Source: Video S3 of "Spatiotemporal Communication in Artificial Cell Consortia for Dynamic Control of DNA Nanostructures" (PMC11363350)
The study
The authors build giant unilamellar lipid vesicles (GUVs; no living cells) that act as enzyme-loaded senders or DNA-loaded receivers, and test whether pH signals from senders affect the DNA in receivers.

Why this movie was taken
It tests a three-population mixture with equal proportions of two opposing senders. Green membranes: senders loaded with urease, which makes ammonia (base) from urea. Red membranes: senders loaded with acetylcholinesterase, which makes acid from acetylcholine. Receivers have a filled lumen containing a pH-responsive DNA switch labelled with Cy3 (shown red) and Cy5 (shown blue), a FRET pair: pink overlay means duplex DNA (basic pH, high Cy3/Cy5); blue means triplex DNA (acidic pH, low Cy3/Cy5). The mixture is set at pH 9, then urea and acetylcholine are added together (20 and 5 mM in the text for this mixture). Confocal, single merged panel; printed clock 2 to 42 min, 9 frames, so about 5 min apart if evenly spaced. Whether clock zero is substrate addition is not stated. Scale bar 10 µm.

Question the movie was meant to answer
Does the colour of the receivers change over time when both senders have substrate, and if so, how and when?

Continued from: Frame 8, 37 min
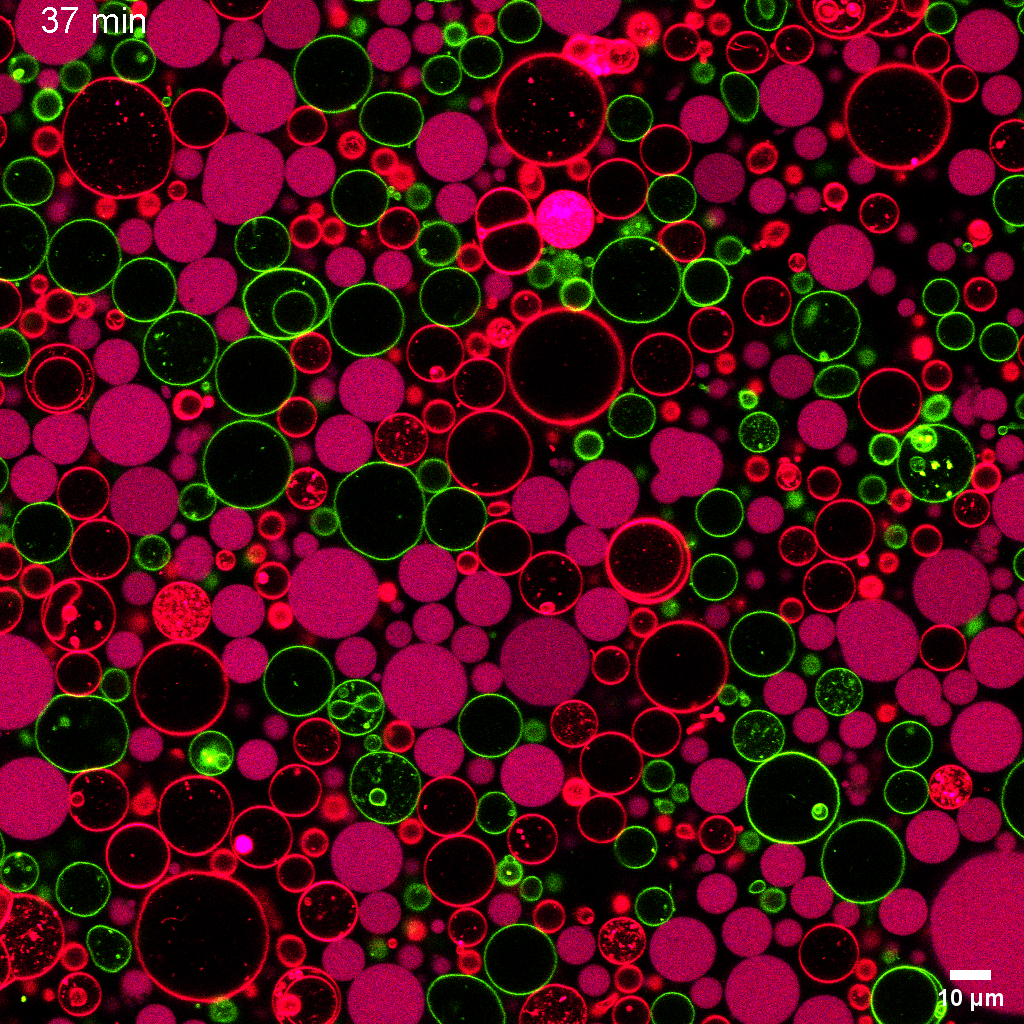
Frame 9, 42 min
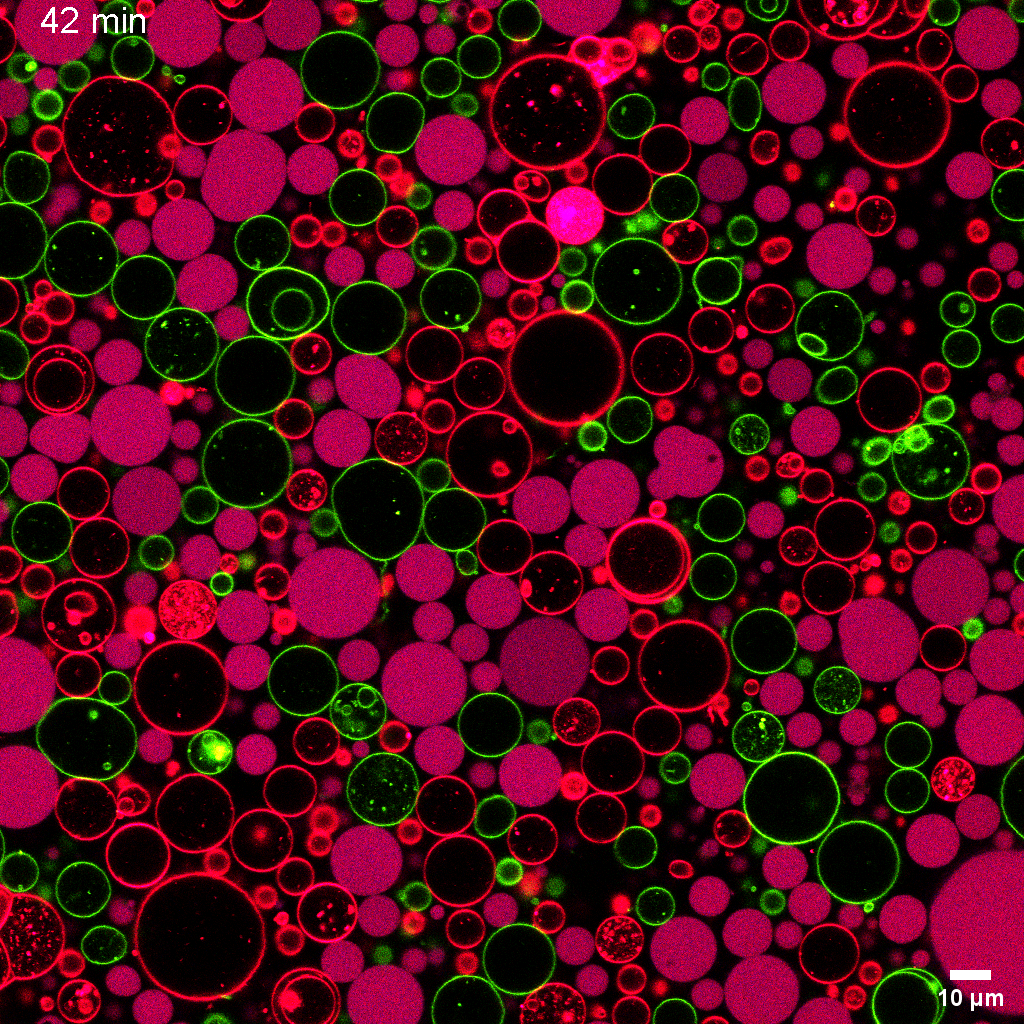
The receivers have settled on the basic side: between 37 and 42 min their Cy3 relative to Cy5 changes little if at all, so the DNA now stays mostly duplex. Urease may still be making ammonia, because a nearly fully opened switch cannot report a further pH rise.

The dimmer receivers still share their neighbours' Cy3/Cy5 ratio, so DNA amount or focus, not a different pH or slow switching, explains them.

Over the whole movie, the two opposing senders give the receivers a transient acidic state: triplex by 7 min, deepest near 17 min, barely lifting by 22 min, then back to duplex mainly by 32 min. Fast acid from limited acetylcholine, followed by slower base from more plentiful urea, probably sets this timing. The study's single-sender movies point the same way: with acetylcholinesterase senders alone the DNA folds within about 8 min and has not reopened by 22 min, and with urease senders alone, starting acidic, it opens only after about an hour. Their doses and starting pH may differ. Receivers and senders stay largely intact and separate, so the response needs only small diffusing molecules.

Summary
Two opposing senders share a medium with receivers whose DNA reports pH. Acetylcholinesterase releases acid from acetylcholine, and urease releases ammonia from urea. Acid favours triplex and raises energy transfer from Cy3 to Cy5; base restores duplex.

At 2 min the receivers were mostly duplex (displayed Cy3/Cy5 about 2.3). By 7 min they had moved strongly toward triplex (0.7), with a smaller step to a minimum near 0.53 at 12–17 min. A small but nearly universal rise had begun by 22 min (0.57). Cy3 recovered clearly by 27 min (0.8), jumped by 32 min (2.15) and levelled off at about 2.3 by 42 min, as at the start. Receivers beside either sender type behaved alike and switched together, so they probably read a shared pH.

The likely mechanism is fast acid from limited acetylcholine, later overtaken by base from more plentiful urea. Cooperative folding, and perhaps urease speeding up as pH returns toward 7 (PMC9007528), would sharpen the return. Both plateaus are poor guides to whether the enzymes are still working. Cy5 rose as Cy3 fell, and Cy3 later recovered, so bleaching was not the main cause of the early drop.

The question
Yes: the receivers change from duplex to triplex and back again when both senders have substrate. The movie answers this clearly. The acid phase appears between 2 and 7 min and is deepest at 12–17 min. The reversal is just measurable by 22 min, obvious by 27 min, strongest between 27 and 32 min and nearly complete by 37–42 min.

The movie only partly explains why. It does not measure pH and has no substrate-free control, so enzyme rates and substrate depletion remain inferences. Single-sender movies from the same study support the order. Acetylcholinesterase senders alone drive the switch to triplex within about 8 min, without return by 22 min. Urease senders alone, starting acidic, leave it folded for about an hour and open it by 80 min. Doses and starting pH may differ, so the times cannot be compared directly. Clock zero may not be substrate addition, and transitions are timed only to about 5 min.

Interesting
1. A large receiver in the lower centre loses brightness gradually, ending about a quarter dimmer than its neighbours in both dyes while its Cy3/Cy5 ratio stays like theirs. Its DNA therefore switches normally but less of it is seen. The loss starts well before a smaller neighbouring receiver, still present at 27 min, is gone at 32 min, and the large one widens by only about 4%, so fusion is a poor explanation. Slow leakage or a changing focal plane is possible. Confidence is high for the dimming, low for its cause. 3D imaging with a pH-insensitive lumen dye would test this.

2. Several urease senders look oval at 7–32 min and rounder by 42 min: about a third of those measured are clearly elongated at 12–17 min and a tenth at the end, with no consistent trend in acetylcholinesterase senders. Added solutes may have drawn water out, with later re-entry as urea crossed the membrane. Crowding is an alternative, and confidence is low because few vesicles are involved. Enzyme-free vesicles, non-reacting osmolytes and volume measurements would help.

3. One very bright Cy3/Cy5-like vesicle never visibly switches. Its Cy3 is saturated throughout and so cannot report, but its Cy5 is mostly unsaturated and does not rise in the acid phase as it does in receivers. Aggregated DNA, membrane dye spilling into both signals, or a sealed, multilayered compartment could explain this. Confidence is high for the missing Cy5 rise, low for the cause. Lower gain, separate channels and an added proton carrier would distinguish these.

